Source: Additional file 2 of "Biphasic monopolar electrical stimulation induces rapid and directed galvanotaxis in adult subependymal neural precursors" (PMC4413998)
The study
The authors grow neural precursor cells (NPCs) from the subependymal zone of adult CD1 mouse brains as neurospheres, plate them in glass galvanotaxis chambers, and film them with or without charge-balanced biphasic electrical pulses to test whether such pulses affect cell migration.

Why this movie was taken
It is the no-stimulation control (label in frame: "Non-stimulated"). Neurospheres (80 to 100 µm when plated) sat for 17 to 20 hours on poly-L-lysine and Matrigel in serum-free medium with EGF, basic FGF and heparin, used to keep the cells undifferentiated. No electric field is applied. Single greyscale panel of live cells; no fluorescent marker is described and the contrast method is not stated. The green dotted vertical lines are not explained in the paper; they are probably fixed position references. Images were taken once per minute; imaging in the study lasted 2.5 to 6 hours. 1 s of video = 15 min of real time. No clock or scale bar is visible in the frames supplied.

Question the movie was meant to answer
How do undifferentiated NPCs behave, and do they change position, when no electrical stimulation is applied?

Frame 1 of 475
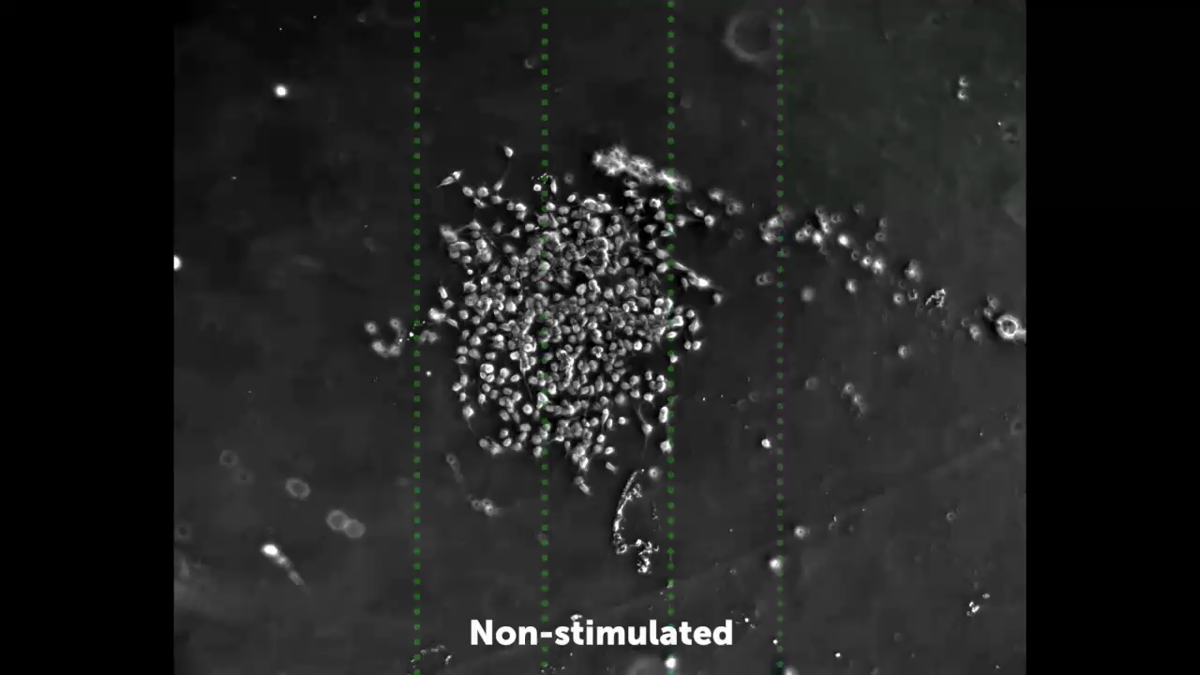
The cells are neural precursors, a mix of stem cells and their progenitor offspring from the adult mouse subependymal zone, that grew as a floating neurosphere and have now settled onto an adhesive floor. Poly-L-lysine holds their negatively charged surfaces, and Matrigel supplies laminin, which these stem and progenitor cells can bind through α6β1 integrin (PMC5156690) and probably use for traction. EGF and basic FGF keep them undifferentiated and able to divide. EGF also bears on motility: without it, the same kind of precursor migrates more slowly in an electric field (PMC3166127), so this medium is not necessarily a "no movement" signal. With no field applied, the control asks whether the cells shift position by themselves, and whether any movement has a shared direction.

After 17 to 20 hours, the sphere has already flattened into a loose, roughly round colony of several hundred cells, so cell-substrate adhesion has partly replaced the cell-cell contacts that held it together. Most cells are compact and rounded with few visible processes, fitting an undifferentiated state, though shape alone cannot prove it. A few at the rim are spindle-shaped or extend thin processes outward, probably exploring the matrix. The scattered bodies beyond the colony may be loose cells, dead cells or debris. One frame cannot show whether any cell is migrating; the rim provides the baseline.

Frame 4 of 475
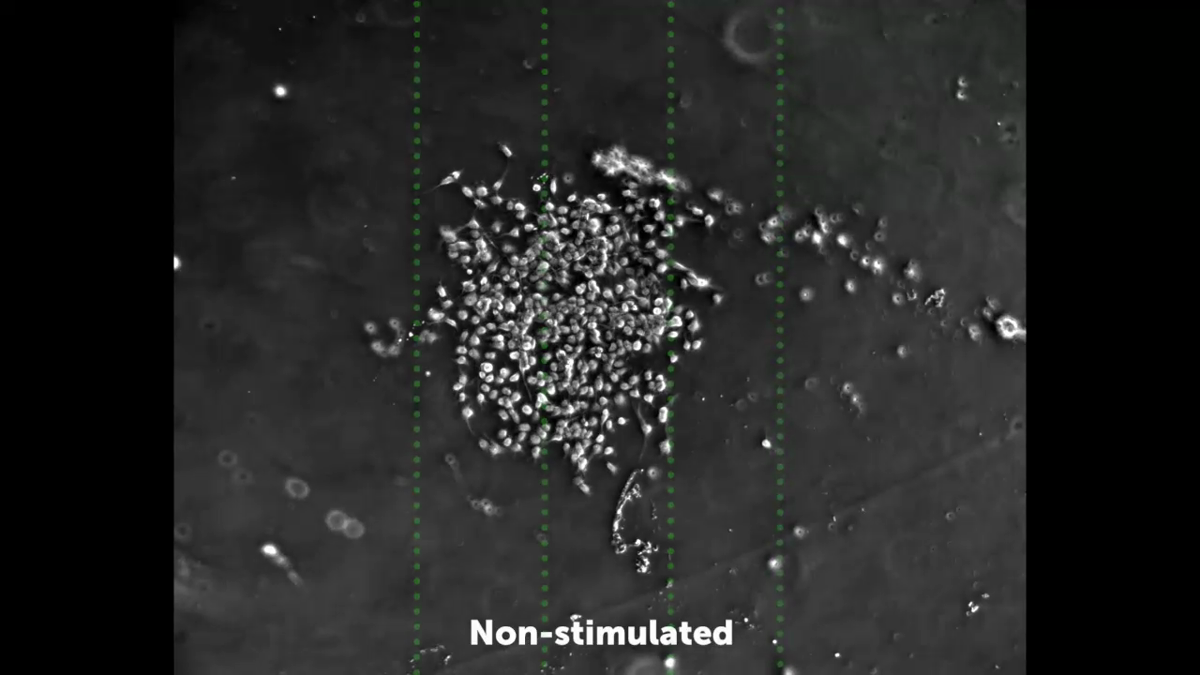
Over the few minutes at most that separate these frames, the colony holds its outline and nearly every cell keeps its place beside the same neighbours. That fits cells that are well anchored: migrating precursors usually move tens of micrometres per hour or less, so little travel is expected in so short a time. This stillness cannot yet tell a resting cell from a slow migrating one.

The only hint of activity is at the sparse upper rim. One isolated spindle-shaped cell shows a thin process reaching slightly farther from the colony, and its process-bearing neighbour looks a little more elongated, with its body shifted by a fraction of a cell length. These cells are probably probing the matrix, with actin-driven extension at the tip and new integrin contacts. The changes are close to the limit of what compression lets us resolve, so later frames must show whether they persist. No shared direction of movement is visible.

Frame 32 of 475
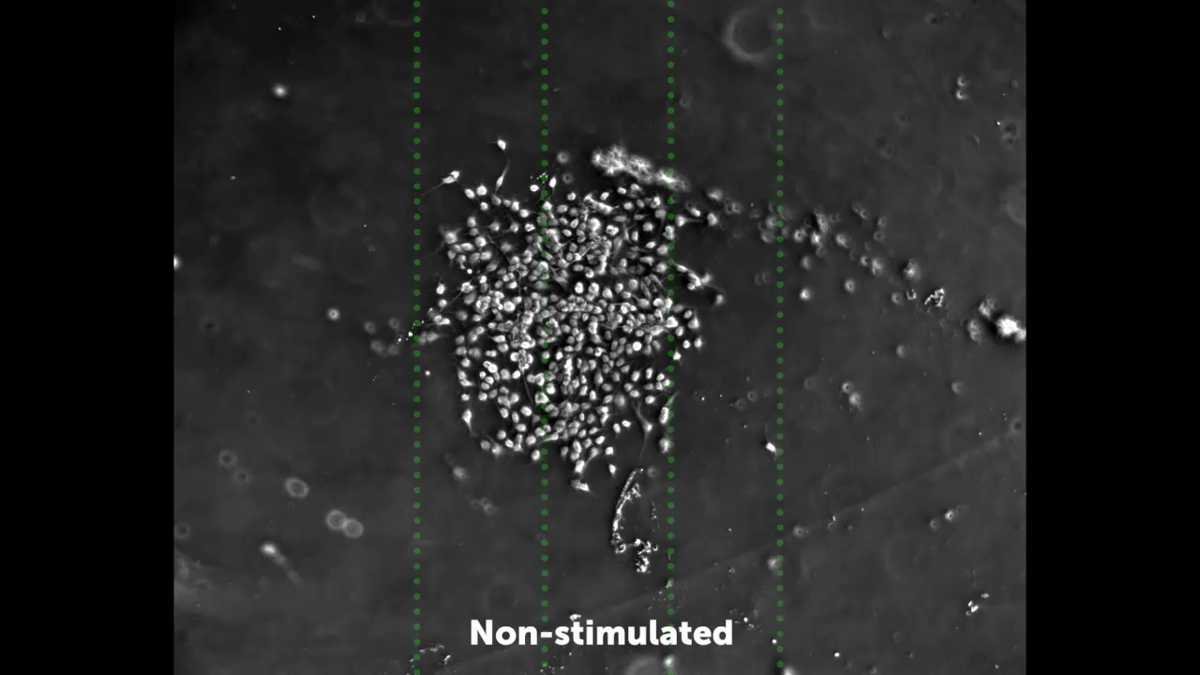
The precursors stay anchored as a colony while rearranging locally, but at the rim the first cell is already travelling. Over roughly a quarter of an hour, the colony keeps its outline and most cells keep their neighbours. Inside it, individual bodies and the gaps between them look more distinct, probably from small adjustments of contacts and cell height, though a focus change could do the same.

At the upper rim the earlier hint of probing has become migration. The outermost cell has moved about one body length farther out, and its neighbour has followed by about half as much, keeping a long, thin process pointing toward it. At the lower rim, another cell now has a brighter, more tapered body with a trailing or exploratory process. Actin-driven extension with myosin-driven contraction probably underlies both.

These movements point different ways, so they fit unguided exploration rather than directed migration. Blurred round bodies that appear or shift just outside the colony are probably loosely attached or floating, so their displacement is not evidence of crawling.

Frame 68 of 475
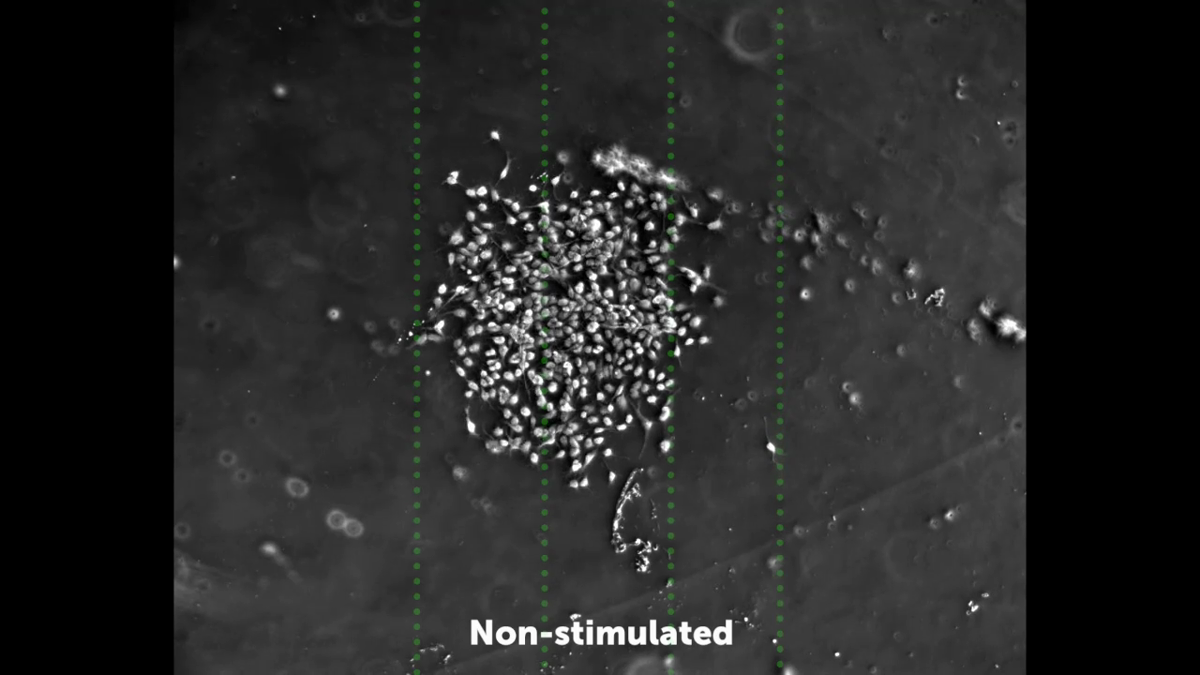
Cells at the rim keep migrating as well as probing, while the colony as a whole stays anchored. Over roughly 18 minutes, the outermost cell at the upper rim moved its body about another body length outward, and the spindle-shaped cell behind it travelled about as far while keeping a thin process extended toward it. The nearby process-bearing cell stayed put and drew in its outward process, so probing does not always lead to advance. At the lower left rim, another cell body shifted downward, leaving a thin process behind. This fits cycles of protrusion, adhesion and myosin-driven pulling of the cell body, which probably carry each cell about one body length at a time.

An isolated cell well outside the colony has put out fine processes, so at least one of those scattered bodies is living and attached.

Inside the colony, cells change shape and jostle without a shared drift. The rim movements head different ways, mostly outward, as expected for undirected dispersal into free space.

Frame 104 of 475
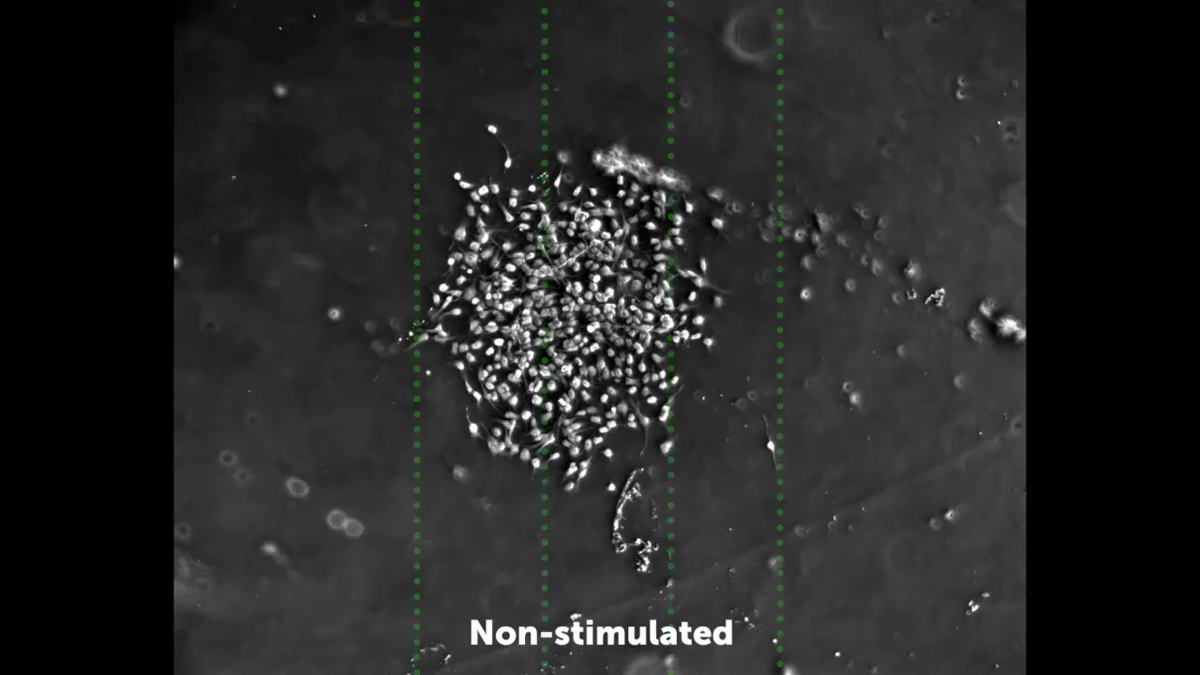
The precursors keep dispersing in small steps from an anchored colony. Over roughly 18 minutes, the spindle-shaped cell behind the outermost cell advanced by about one body length, and the outermost cell drifted on by most of a body length, so the gap between them hardly changed. The follower's process still reaches toward the leader, perhaps because it holds on to that cell or follows its track. Its body is probably being drawn forward by myosin contraction behind an already anchored process.

The nearby process-bearing cell moved slightly back toward the colony and looks more compact, so cells can retreat as well as advance. On the left flank, cells became more tapered, with long processes pointing outward, and one small cell below the lower tip moved about a body length farther out. The isolated cell beyond the colony has long processes at both ends but its body has barely moved, showing exploration without travel.

Interior cells still shuffle, and the colony shows no shared drift.

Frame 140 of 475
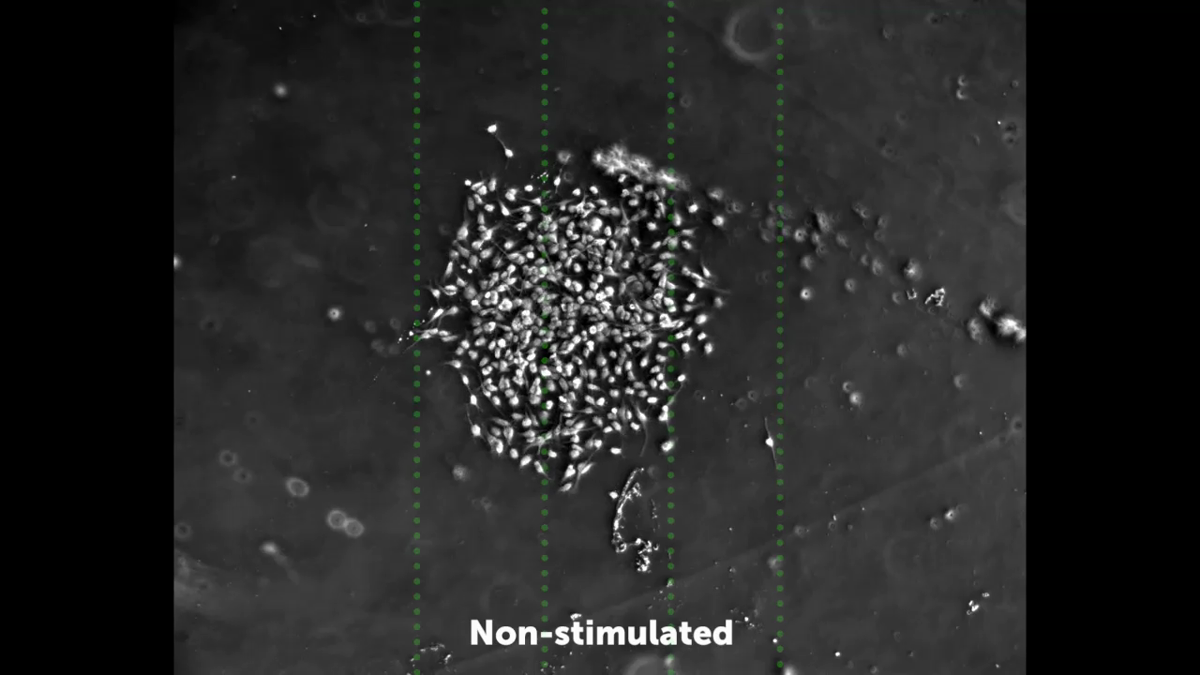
The leading pair shows how a precursor travels: its process stays anchored ahead while the body is drawn up behind it. Over about 18 minutes, the follower crept steadily outward by roughly a body length and became more compact, while the leader barely moved, so the process between them shortened and straightened. Actomyosin contraction probably pulls the follower along. Their contact, or matrix the leader has already crossed, may steer it, but one pair cannot separate these.

Other rim cells show no common heading. At the upper left corner of the colony, a protruding cell retreated toward its neighbours, while a small cell below the colony moved farther out, up against the debris. The isolated cell kept both processes but hardly travelled.

Inside, a gap on the right side has widened around a large, dim, rounded body as neighbours shifted, probably by local rearrangement or cell flattening. The colony's outline has not drifted, so individual motility persists without net displacement.

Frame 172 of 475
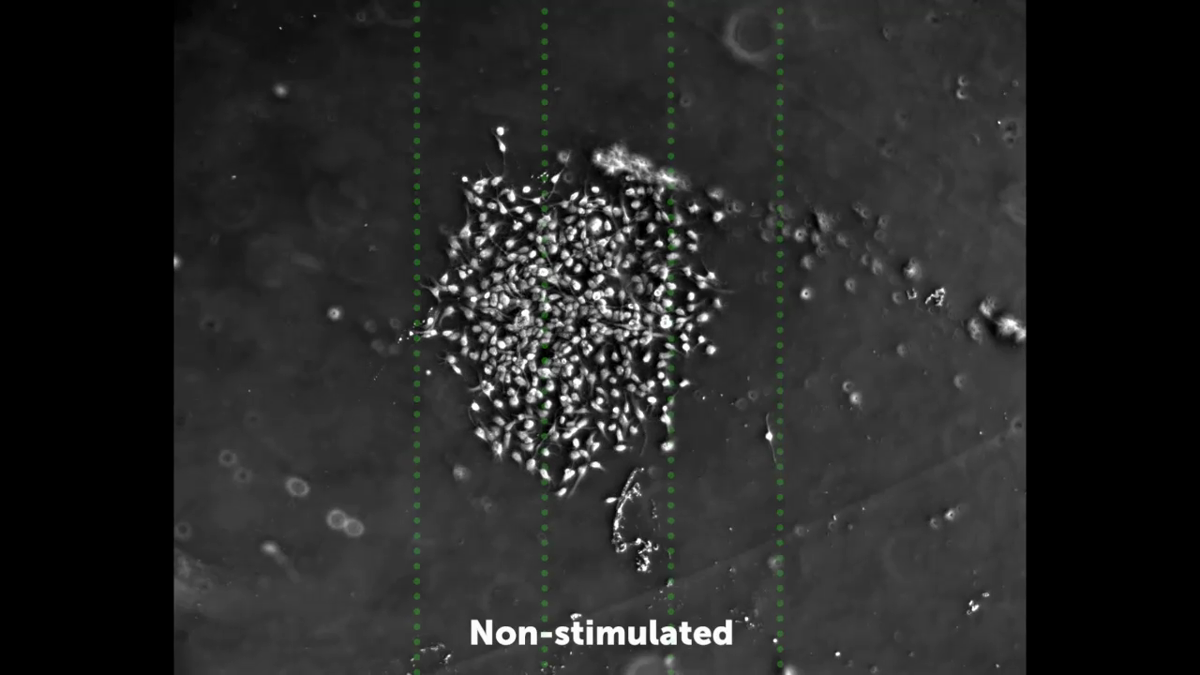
The leading pair has changed from outward advance to drawing together, so even the most motile precursors do not keep a fixed heading. Over about 16 minutes the leader slid sideways by a body length, toward the follower's side, while the follower moved outward about as far, and the gap between their bodies fell to roughly half. The follower's process no longer stops at the leader but slips along its flank, so it is probably gripping matrix beyond that cell and hauling its own body forward. Tension through their contact may have helped bring the leader across, but two cells that simply crawled toward each other would look similar.

The isolated cell, which had explored without travelling, has now shifted its body a short way along its own long axis, toward the colony's upper side, with processes still at both ends. This fits a cell body being pulled along an anchored process, with no neighbour in contact.

Within the colony, gaps have opened among cells in the lower half, probably as contacts loosen and cells shuffle. The outline stays put, and the rim shows no shared direction.

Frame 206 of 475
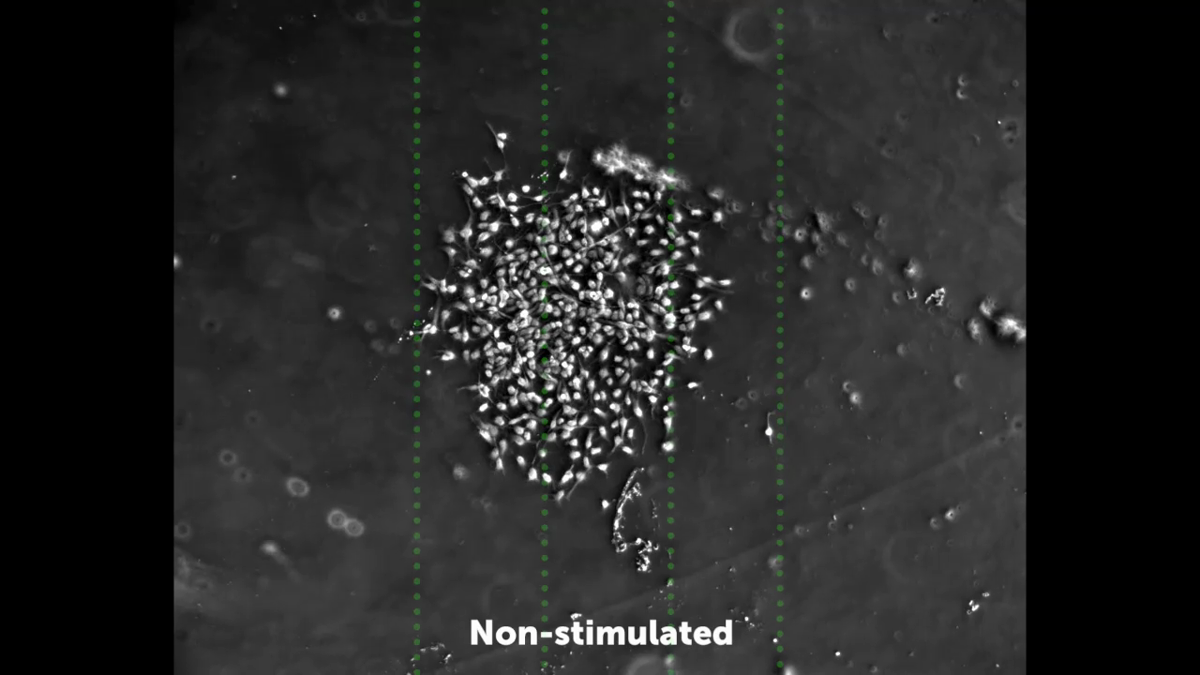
The precursors keep moving by short, process-led steps, and contact between two cells does not lock them into a shared course. Over about 17 minutes, the leading pair closed its gap until the bodies were almost touching. This time the leader did most of the moving, edging back toward a nearly stationary follower, so it was probably pulled or crawled inward. The follower, meanwhile, has extended its process right past the leader and away from the colony, so meeting another cell has not turned its protrusion back.

Elsewhere on the upper rim, a tapered cell advanced outward by about a body length behind its leading process, and on the right flank another cell body moved out to where processes already extended. The isolated cell crept about half a body length farther, and its lower process has become shorter or fainter, perhaps as its trailing adhesions release.

Inside the colony, the gap on the right has widened further as neighbours shuffled apart. The colony as a whole has not drifted, but its rim now lies slightly farther out than at the start, by about 5% of the radius on average. These local, differently directed movements still fit unguided motility.

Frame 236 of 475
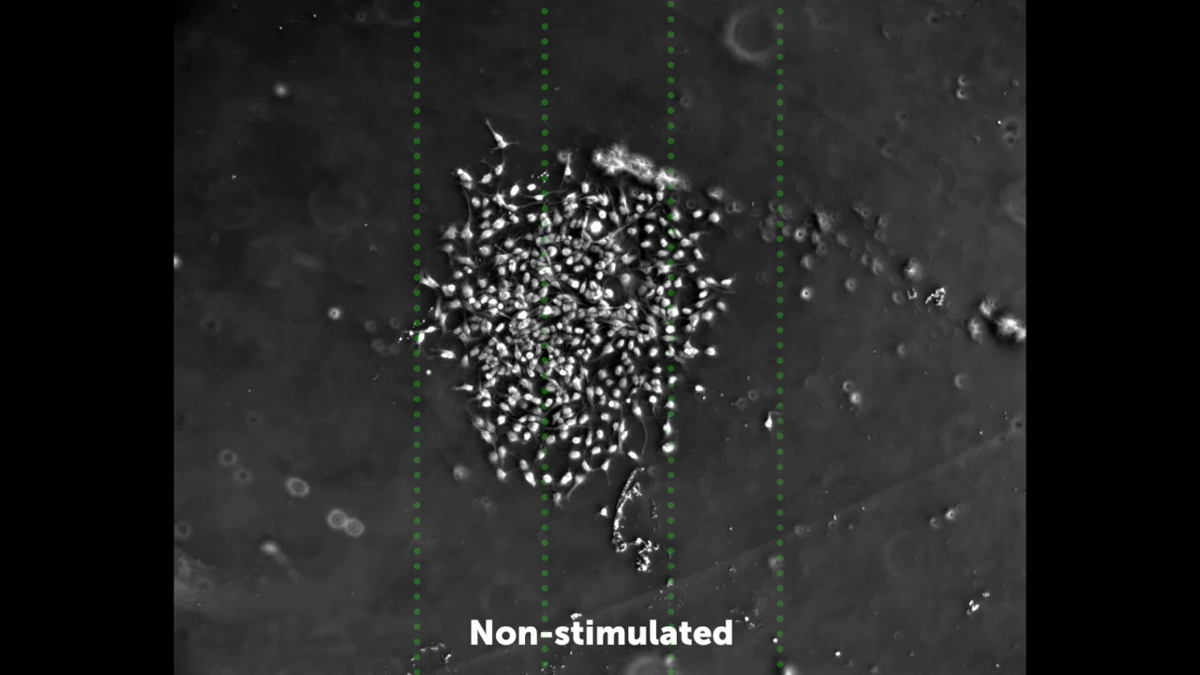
The leading pair swaps places, which shows that one precursor can pass another without either losing its motility. Over about 15 minutes the follower's body slid along its long outward process past the leader; the two bodies touched and overlapped for several minutes, and the former follower is now almost certainly the outer one. The former leader lies on the colony side with processes spread to both sides. Actomyosin probably drew the follower toward an anchorage already established beyond its neighbour.

The isolated cell's body also advanced most of a body length along its forward process. The process ahead shortened and the rear one is hardly evident, which fits pulling toward an anchored tip after rear adhesions release, here without touching a neighbour. At the lower right rim, one cell moved outward by over half a body length and another farther up edged out slightly.

Inside the upper colony, a large, bright, round cell stands out more as its neighbours move off. It has kept this place and rounded shape since the opening frames, nearly two hours, which is too long for ordinary mitotic rounding; a poorly spread or raised cell is likelier.

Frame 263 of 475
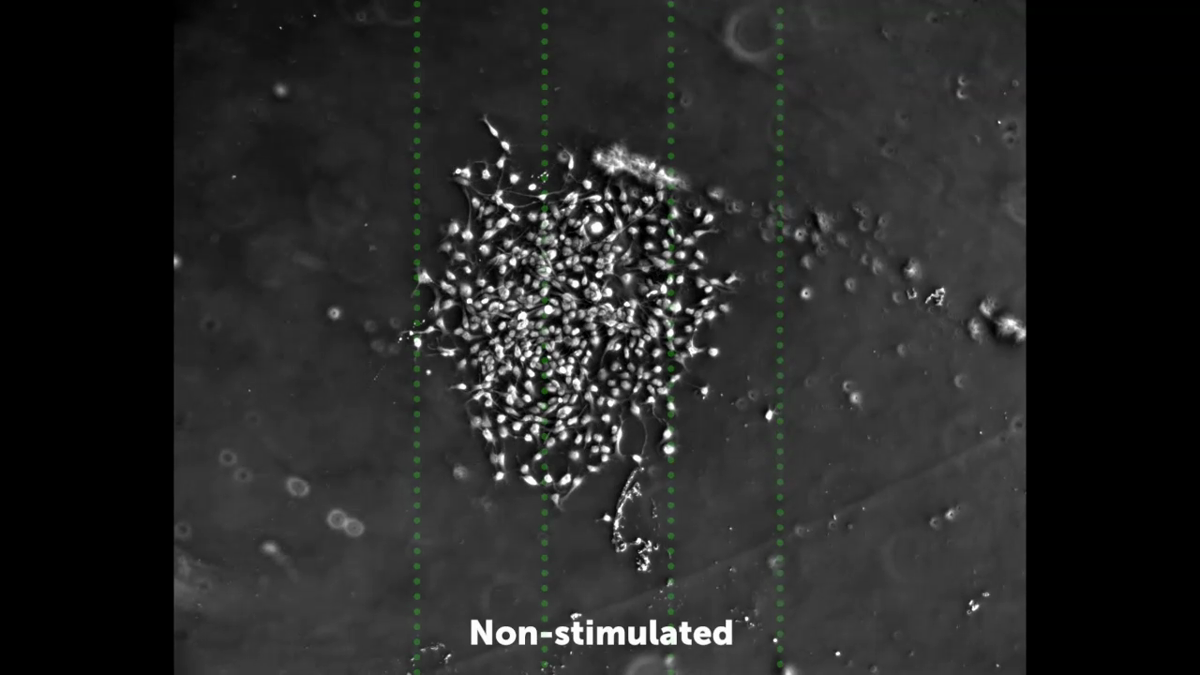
The precursors make and break contacts without committing to a direction. Over about 13 minutes the pair that had swapped places separated: the former follower, now outermost and elongated, moved outward by more than half a body length along its process, while the former leader sits slightly nearer the colony and stays linked to it by a thin strand. Their contact was therefore transient. Weakened adhesion and the outer cell's already established outward polarity could explain the split.

The isolated cell moved nearly another body length along the same line, as fast as before, and is now compact with little visible process. One cell on the lower right rim edged outward.

Inside, local rearrangement runs both ways: the right-hand gap that had been widening is now partly filled by neighbours and their processes, while a gap on the left flank has opened. The large rounded cell in the upper colony has neither divided nor spread. The colony itself shows no clear drift, consistent with undirected motility.

